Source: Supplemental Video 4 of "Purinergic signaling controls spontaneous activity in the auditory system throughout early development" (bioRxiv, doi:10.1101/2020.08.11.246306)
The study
The authors examine spontaneous activity in the mouse auditory system before hearing begins, from the cochlea to the midbrain, asking when it appears and what drives it.

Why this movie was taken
It compares two positions along the cochlea at one age. Pieces of cochlea were dissected from postnatal day 0 (P0) Pax2-Cre;R26-lsl-GCaMP3 mice, kept in culture for 2-6 h, then imaged by confocal microscopy at about 32-34°C. No drug is mentioned for this movie. Green is GCaMP3, a calcium sensor (brighter when calcium rises) expressed in nearly all cochlear cells. Left panel: apex; right panel: base. Dashed lines in the opening frame outline the labelled inner hair cell and inner supporting cell regions. The clock at bottom right reads 300 s at the end. The methods give 2 frames per second, but about half of the file's frames are distinct, so the interval shown is uncertain. No scale bar is visible.

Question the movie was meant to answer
What calcium changes occur in the inner supporting cells and inner hair cells, and how do apex and base compare?

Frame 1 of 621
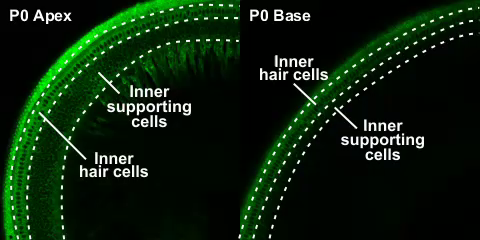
This is the newborn mouse organ of Corti, before hearing begins, when the cochlea must generate its own activity. A single row of inner hair cells, the future sound sensors, borders the inner supporting cells of Kölliker's organ, a transient epithelium coupled by gap junctions. Work in slightly older cochleae shows that supporting cells release ATP, which acts on their own P2RY1 receptors and raises calcium from internal stores. Calcium-activated TMEM16A channels then drive chloride and potassium efflux; the potassium depolarizes nearby hair cells, which fire and excite auditory neurons (PMC7015667). Because the cochlea matures from base to apex, comparing the two ends at P0 asks whether this machinery, and the hair cells' response to it, is already working at both.

No cluster is lit in either piece. The row of dark ovals marks the inner hair cells, most likely their nuclei, which exclude GCaMP3. Hair cell calcium should therefore show in the thin cytoplasm around each oval, not inside it, and a dark oval does not mean a silent cell. The brighter band on the outer hair cell side may reflect more sensor, higher resting calcium or focal depth. At the base, the supporting-cell region is narrower and the whole epithelium dimmer, so baseline brightness alone cannot be read as less activity; changes over time will matter.

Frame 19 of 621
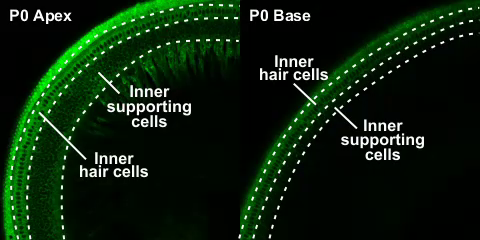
No biological time passes here: the labelled view is one image held on screen for annotation, unchanged from the opening and with no running clock. The cells therefore keep exactly the same GCaMP3 signal at both ends, and this lack of change says nothing about how often the supporting cells or hair cells are active.

What the outlines do give is anatomy. The authors' inner hair cell zone takes in the row of dark ovals and the narrow rim on their Kölliker's organ side, while the inner supporting cell zone begins beyond that rim. A calcium rise in the rim therefore lies where the base of the hair cells meets the phalangeal and border cells that wrap them, and will need care to assign.

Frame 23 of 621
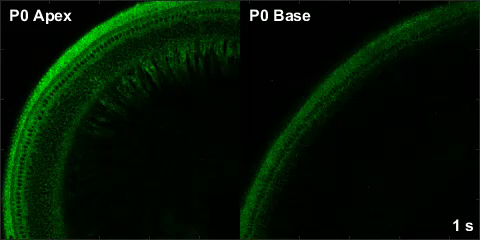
The apical supporting cells are already slightly active as the timed recording starts, with the clock reading 1 s. A small group in the middle of Kölliker's organ is faintly brighter than its surroundings, barely above the grain, as a weak local calcium response would look. No stronger cluster is lit, and the thin rims around the dark hair cell ovals show no rise. The streaked tissue on the inner side of the supporting cells, probably developing spiral limbus, keeps its pattern. At the base, hair cells and supporting cells show no local rise.

The grain that now covers both tissues fits a switch from the held, smoother image to single live scans better than a calcium response, because it is spread out rather than confined to a group of cells. The recording proper begins here, and one second is too short to compare the two ends.

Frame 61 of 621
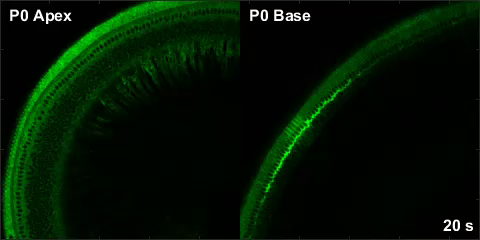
The basal inner hair cells fire together over a long stretch of the row, while apical supporting cells respond with little sign that hair cells join them. At the base the row is quiet at 18 s; at 19 s GCaMP3 is bright beneath about 30 hair cells, and by 20 s beneath nearly 40. The rise lies in a crescent at the Kölliker's organ side of each dark oval. In companion P0 movies the authors mark hair cells active when just this crescent brightens, and single crescents persist under P2RY1 block, so hair cell cytoplasm is the likely source; the wrapping phalangeal cells may add to it.

A dimmer supporting-cell cluster, about 13 hair cells long, lights in the middle of the line together with stripes between and beyond the hair cells, probably phalangeal and pillar cells. ATP was therefore probably released there, and potassium excited hair cells on both sides.

At the apex, faint groups at 1-4 s are followed by a patch near the limbus at 12-16 s and a bright cluster closer to the hair cells at 14-19 s. Hair cell crescents beyond that cluster do not rise, so released potassium probably excites apical hair cells weakly.

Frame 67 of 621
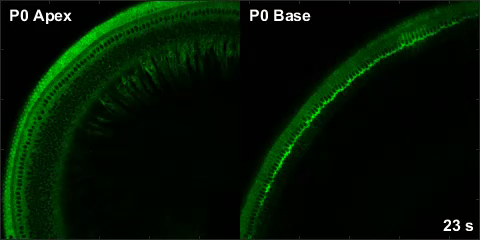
Almost the whole visible row of basal inner hair cells is now active. The line of bright crescents creeps outward by 21 s, then by 22 s jumps ahead by some 25 cells, as a second compact group of supporting cells lights on the Kölliker's organ side together with a new striped group between and beyond the hair cells. The second group is separate from the first, so a second ATP release that joins the first event is likely; whether the first event triggered it cannot be told. The first stripes fade meanwhile, though the hair cells there stay bright.

Each striped patch sits opposite a supporting-cell cluster, so it probably marks where ATP is high enough to reach phalangeal and pillar cells. The hair cell line runs well past both clusters, which fits potassium spreading along the row to easily excited hair cells. At the apex, neither supporting cells nor hair cells show a new event. One episode cannot establish event rates, but it shows a much wider hair cell response at the base.

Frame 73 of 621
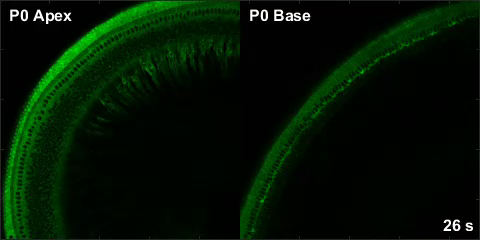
The basal inner hair cells are now falling silent one by one, and the long event is ending. The bright crescents dim along nearly the whole row from 23 to 26 s, but unevenly: some stretches break up by 25 s, while others stay bright and leave islands of one or a few cells at 26 s. The second striped group between and beyond the hair cells, probably phalangeal and pillar cells, is gone by about 25 s, while its supporting-cell cluster lingers faintly. This would fit ATP falling below threshold first at the edge of its reach.

Extracellular ATP is probably being degraded or diluted and potassium cleared, so hair cells repolarize and pumps remove their calcium. The patchy decline suggests that each hair cell sets its own recovery, as expected of separately excitable cells that share a common stimulus. The ovals stay dark throughout, because GCaMP3 is excluded from the nuclei. At the apex, neither cell group shows a new event.

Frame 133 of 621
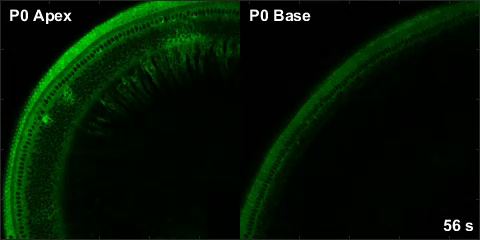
The apical supporting cells release calcium repeatedly at separate sites, so the apex has its own intermittent generator. A compact cluster at the hair cell border at 34 s, with a few cells outlined around the dark ovals, is followed by a faint one at 36 s, others at 42 and 47 s, the latter bright and close to the hair cells, and one near the limbus at 51 s. By 56 s two compact clusters are lit near the row while a broader patch spreads along the limbal edge. Most sites fade within about 4 s, so ATP is probably released locally and cleared fast.

Basal hair cells responded again. The end of the row brightened near 35 s, and at 49-51 s about 20 cells rose in one stretch around a small supporting-cell and striped focus, with a dozen more at the far end; most had cleared by 56 s. The pattern repeats: a small focus, and a much longer line of hair cells.

At the apex, single bright points at the hair cell bases by 56 s, away from any bright cluster, are probably individual hair cells.

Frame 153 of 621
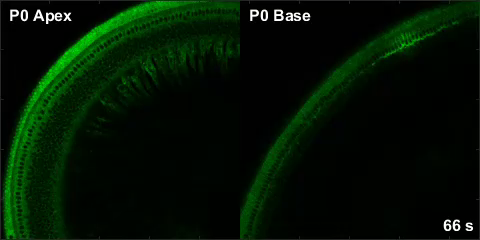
The supporting cells at both ends keep generating separate events, but hair cells join them very differently. At the apex, the mid-epithelial cluster grows across Kölliker's organ to the hair cell border by 58 s, while the compact one beside it fades and a new site lights further along the row. The limbal patch persists at 58 s and is gone by 60 s, when a band of cells near its edge, spanning from the hair cells toward the limbus, has risen; it decays over about 2-4 s. This spread fits ATP diffusion aided by gap junctions. Even with several large clusters lit at once, hair cell crescents outside them appear only as scattered single points at 56-58 s, probably individual hair cells, and never join into a line.

The base stays quiet from 58 to 64 s. By 66-67 s nearly 30 hair cells along one stretch respond together, tapering both ways from a supporting-cell cluster about 9 hair cells long, with stripes reaching past the row. Release probably began at that cluster, and the extra cells on either side show how readily basal hair cells are recruited.

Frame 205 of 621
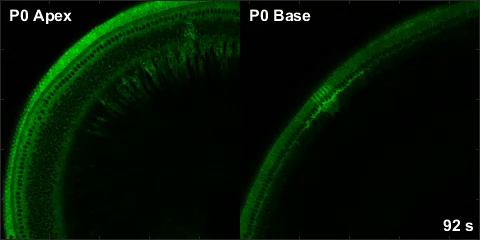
Supporting cells at both ends keep starting local calcium events at different times, and at the base each one brings a stretch of hair cells with it. The 66 s response has nearly cleared by 70 s. A small event of about 8 hair cells appears elsewhere at 73-74 s, a striped one lights a far stretch at 78-79 s and is gone by 84 s, and a strong event arises at 91-92 s. The strong one overlaps the 74 s supporting-cell site, so the same cells can probably release ATP again within about 20 s.

By 92-93 s its supporting-cell cluster in Kölliker's organ is about 8 hair cells long, with stripes of about the same length, yet some 26 hair cells glow along the row. The central focus fits an ATP source with limited reach; potassium, or greater excitability of basal hair cells, must carry activation further.

At the apex, only a faint cluster shows at 70 s; a dim rise at about 87 s precedes a separate patch at 92 s crossing much of the epithelium. No line of hair cells accompanies it.

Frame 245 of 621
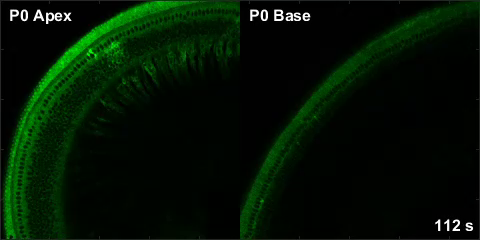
The apical supporting cells are now the more active group, while the base rests between large events. The strong basal response clears by 96 s, and no extended one follows through 112 s. Only one-cell bright crescents appear at the row's far end at about 105-112 s with no supporting-cell cluster beside them, probably single hair cells firing on their own. In a companion P0 movie similar lone crescents persist under P2RY1 block, so they need no purinergic event.

At the apex, two weak clusters at 98 s fade by 102 s. A compact, bright cluster against the hair cell row at 108 s is gone by 112 s, when a diffuse patch and a small bright group have risen further along. These two may share one ATP source or be separate releases. The different spreads suggest that the amount of ATP released, or local sensitivity, varies from event to event.

The small group at 112 s outlines both sides of dark hair cell nuclei, favouring the phalangeal cells that wrap them. Crescents beyond the clusters stay dim, so apical hair cells seem to be recruited little even by strong supporting-cell responses.

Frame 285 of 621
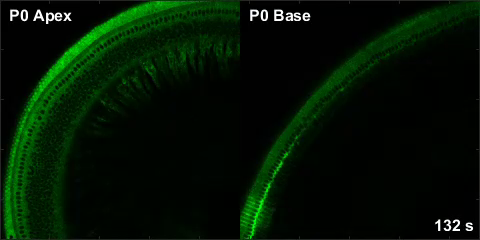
The apical patch first peaks as one of its largest events, then the base builds a new extended one. At 113-114 s the apical response fills a patch of Kölliker's organ about 10 hair cells long, merging the diffuse and bright groups seen at 112 s; signal around the hair cells is as long as the patch and no longer. It clears by 117 s, and a compact cluster at 118 s and fainter ones elsewhere follow.

At the base, only scattered hair cells glow until a small event with stripes lights about a dozen hair cells at 127 s. At 128-129 s a separate striped site fires near the opposite end with about 13 hair cells. That site has faded by 132 s, while the first end has grown: supporting cells and stripes reach the edge of the field, and hair cells glow along some 28 positions beyond it. Continued ATP release or a second nearby source is likely feeding it.

The hair cell line again runs two to three times further than its supporting-cell cluster, tapering away from it. At the apex the two have the same length, the clearest contrast so far.

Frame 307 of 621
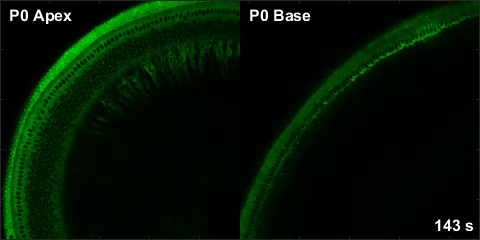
Basal supporting cells drive one large hair cell event and then two more at other sites, so recovery of one stretch does not silence its neighbours. The first peaks at 134-135 s, when supporting cells on both sides of the row are lit and about 36 hair cells are active, cut off by the edge of the field. The outer stripes fade by 137 s and the hair cells by about 138 s, repeating the earlier order of recovery.

A small supporting-cell focus at 138 s, just beyond the first cluster, becomes a short striped event at 139-140 s and is almost gone by 142 s. Hair cells there had been active at 134-136 s, so they can be excited again within seconds by a neighbouring group of supporting cells. By 143 s more than 30 hair cells at the opposite end have risen around another cluster about 6 hair cells long, most likely a separate ATP release.

At the apex, a compact cluster at 134 s expands into a rounded patch by 136 s, then dims, fitting radial ATP spread; hair cells beyond it do not join. A tiny spot beside the hair cells at 140-141 s recruits no neighbours.

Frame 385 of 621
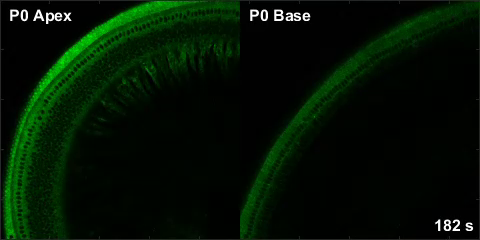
The base winds down rather than falling straight into a long rest. The hair cell event of 143 s, which peaked near 145 s with about 37 cells, has cleared by 150 s. A second one follows at 153-154 s: about 16 hair cells respond around a supporting-cell focus only about 4 hair cells long, with stripes beyond the row. It is gone by about 158 s. A smaller group of hair cells lights at the very end of the field at 171-174 s, probably the visible edge of a cluster beyond it. Otherwise only single crescents glow to 182 s, so the pauses between hair cell events here last about 10-15 s. They probably reflect infrequent ATP release.

At the apex, one compact cluster against the hair cells and a looser patch within Kölliker's organ are lit at 150 s, far apart and probably released separately. Both are gone by 156 s. Smaller groups follow elsewhere, including one near the limbal edge at 162 s and one mid-epithelial at 169 s. By 176-182 s the apex is quiet too. None of these events is flanked by a line of active hair cells.

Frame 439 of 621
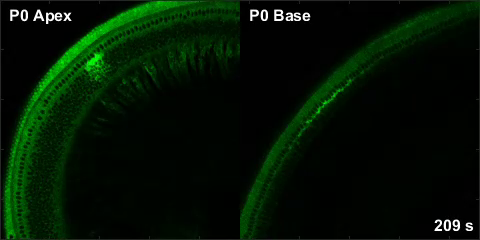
The base comes out of its lull and shows that the supporting-cell and hair cell responses can be uncoupled in size. At 185 s a rounded patch of basal supporting cells about 6 hair cells long brightens on the Kölliker's organ side, with only about 4 hair cells beside it, much like an apical event. Scattered hair cells glow at 188-192 s without a clear cluster. Then at 193-194 s about 24 hair cells fire in a strong line around a small striped focus, fading to weak crescents by 196 s and gone by 200 s. By 209 s a similar stretch, about 20 hair cells, is active again.

This last event has no clear stripes and no resolved supporting-cell cluster, so the release was probably small or out of the imaged plane, or the hair cells were already close to threshold.

At the apex, a compact cluster beside the hair cells at 186 s clears by 191 s. After a faint group at 204 s, a separate, larger patch is lit at 209 s, strongest at the hair cell border and looser toward the limbus, fitting ATP release near the border. Hair cells outside it stay inactive.

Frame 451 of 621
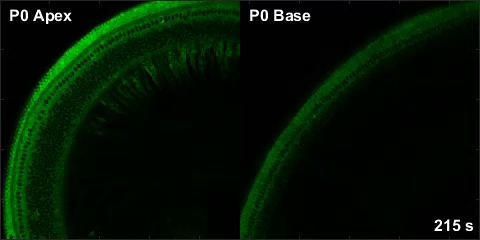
The apical supporting cells carry a calcium wave from the hair cell border across Kölliker's organ, then shut it down within about 4 s. At 209 s the response is strongest beside the hair cells; by 210 s it is wider and reaches almost to the limbal edge. From 211 s the border core dims, while cells further inward stay lit through 212 s and leave only a faint trace at 213 s. This outward shift supports ATP release near the border, with distant cells recruited later by diffusing ATP, gap junctions or both. The signal around the hair cells is no longer than the cluster, about 9 cells, so apical hair cells beyond it are not recruited, apart from perhaps a single cell.

At the base, the hair cell line lengthens at both ends to about 25 cells by 210 s, holds its extent at 211 s while it dims, breaks into islands of a few cells at 212 s, and is nearly gone by 213 s. No stripes and no clear supporting-cell cluster appear, so basal hair cells can fire together with little visible supporting-cell response.

By 215 s both ends are quiet, apart from a tiny spot at the apical hair cell row.

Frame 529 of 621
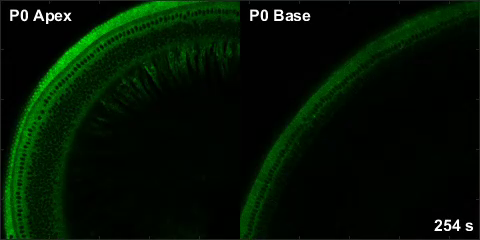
The basal hair cells fire in two successive extended events, then a small one, between lulls. At 222-224 s about 13 hair cells are active around a small focus with stripes. At 226-227 s over 30 hair cells further along respond, centred on a different supporting-cell cluster about 9 hair cells long with its own stripes. The separate foci show that this is a second release and not a wave carried on from the first. By 228 s the stripes have faded and the hair cells remain as a thin line of crescents, gone by 234 s. At 245-247 s a short striped event engages about 8 hair cells near one end, with some lone crescents beside it.

One basal point stays bright the whole time, so it is probably a cell with steadily high calcium or more sensor.

At the apex, a single cell at the hair cell row at 222 s, a faint group near 229 s, a compact cluster beside the hair cells at 234 s and a bright group of one or two cells spanning the row at 246 s arise at separate sites. The last outlines the dark nuclei, favouring phalangeal cells. The apex thus continues its small, scattered releases.

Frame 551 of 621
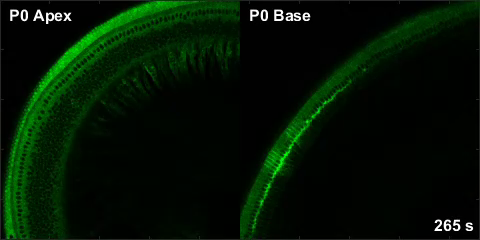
The basal supporting cells leave their lull with three releases in about 10 s, and the last recruits more hair cells than the earlier single-end events. A short striped group at the far end is lit at 256 s with about 12 hair cells. It fades at 258 s, when hair cells at the opposite end rise around another focus. By 260 s this second response has lengthened in patches along the row and gained another small striped patch; by 262 s it is nearly gone.

At 264-265 s that stretch and beyond is active again, more strongly, about 47 hair cells in all, with two striped groups and a supporting-cell cluster about 17 hair cells long. The cluster lies mostly further along than the 259 s focus, so new supporting cells probably released ATP, and the hair cells between were excited twice within about 6 s. They are not left refractory for long. The bigger cluster, perhaps fed by two sites, goes with the longer line.

The hair cell nuclei stay dark ovals within bright cytoplasm. The apex shows at most faint, tiny groups, so the two ends again act independently.

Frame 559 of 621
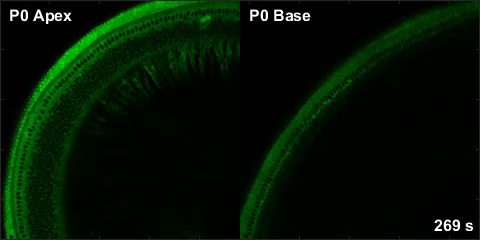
The basal hair cells hold the peak of their large event and then clear it within about 3 s, in the same order as before. At 266 s the line spans about 47 hair cells, and supporting cells on the Kölliker's organ side of the stripes remain lit. The outer stripes dim through 267 s and are gone by 268 s, while many hair cells and part of the inner cluster still hold calcium. At 269 s the remaining signal is broken into islands of one or a few hair cells, lying mostly toward the far end of the line. Later excitation there, as potassium spread along the row, could explain the later recovery, although slower clearance in those cells could too.

That the hair cell line outlasts the stripes supports separate mechanisms: ATP acting near its source on supporting cells, and potassium-driven firing further along.

At the apex, a faint mid-epithelial group fades and a tiny spot lights near the hair cells at 267 s. A separate compact cluster, faint at 268 s, is bright by 269 s, again out of step with the base.

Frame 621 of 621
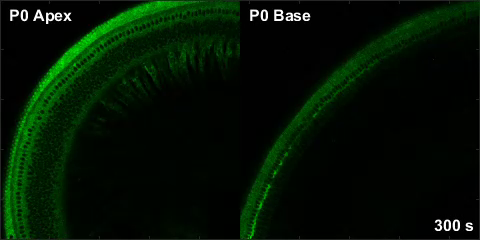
The basal hair cells end the recording in another extended event, so activity persists at both ends through 300 s. At the base, hair cells at one end are lit at 274-275 s, a short striped event arises at the opposite end at 280 s, and another small striped one at 292 s. At 296-298 s a strong event spans about 22 hair cells around a striped supporting-cell cluster of about 8, joined by a further dozen or more hair cells at the end of the row. By 300 s the stripes have gone and both lines of crescents remain. The end line includes the 280 s site but has no focus of its own in view.

Apical supporting cells fire a compact cluster beside the hair cells at 274 s, scattered groups at 276-281 s and a bright compact cluster at the row at 286 s.

Both ends are thus active at P0, with supporting-cell clusters of similar length. At the base, hair cells respond about three times further along the row than the cluster; at the apex, little signal appears beyond it. This points to hair cells, or potassium spread, as the main difference. Without a blocker, ATP as the driver remains an inference from other work.

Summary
Before hearing begins, the cochlea generates its own activity. Work in slightly older cochleae shows that inner supporting cells release ATP, raise calcium through P2RY1 receptors and expel potassium, which excites inner hair cells (PMC7015667). Here GCaMP3 reports calcium in both cell types. The dark ovals of the hair cell row are best read as nuclei without sensor; hair cell calcium shows as a crescent at their Kölliker's organ side, the signal the authors mark as active hair cells in a companion movie. At the base, compact supporting-cell clusters sat in the middle of long lines of active hair cells (about 20-26, 49, 67, 93, 134, 145, 153, 194, 227, 266 and 297 s), often with stripes between and beyond the hair cells; the line at 209-212 s had no clear cluster. Smaller events and lulls came between, notably 96-112 s. At the apex, clusters appeared at scattered sites throughout, each lasting seconds. Some crossed Kölliker's organ, as at 57-60 s and 209-213 s, but hair cells beyond them rarely joined. The ends acted independently. ATP release was not tested here.

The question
The movie largely answers this. Supporting cells show spontaneous calcium rises at both ends, in clusters mostly 3-10 hair cells long at either end and up to 17 at the base. The hair cell response differs. At the base it runs about three times the cluster's length, and the signal 5-10 cells beyond the cluster is still about 40% of that inside (23 s, frame 67; 265 s, frame 551). At the apex it stops at the cluster's edge (211 s, frame 443), and signal there may be phalangeal cells. Only scattered apical points look like single hair cells. Phalangeal cells wrap the hair cells, so they may add to the basal crescents; in rat, a narrow calcium flash along the hair cells has been assigned to supporting cells (PMC13402436). One piece per end and unequal baseline brightness prevent firm comparison of event rates.

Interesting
1. Basal hair cells are recruited far beyond their supporting-cell cluster, within about 1 s at 19 s, and apical ones are not. Basal hair cells may be more excitable at P0, or potassium may spread further. The pattern is fairly certain; the cause is not. Graded potassium puffs while recording hair cells at both ends would separate these.

2. Basal hair cells fire again within seconds when a neighbouring cluster releases (134-140 s; 259-265 s), while one supporting-cell site was seen to repeat after about 20 s (74 and 93 s). Hair cells may therefore pool input from several release sites. I am moderately sure, as clusters could overlap. Paired ATP puffs at one or two sites would test it.

3. Stripes between and beyond the basal hair cells, probably phalangeal and pillar cells, appear only opposite supporting-cell clusters in the large events and vanish before the hair cell line. ATP may reach only its neighbourhood while potassium acts further. Cell identity is uncertain; cell-specific GCaMP with an ATP sensor would help.

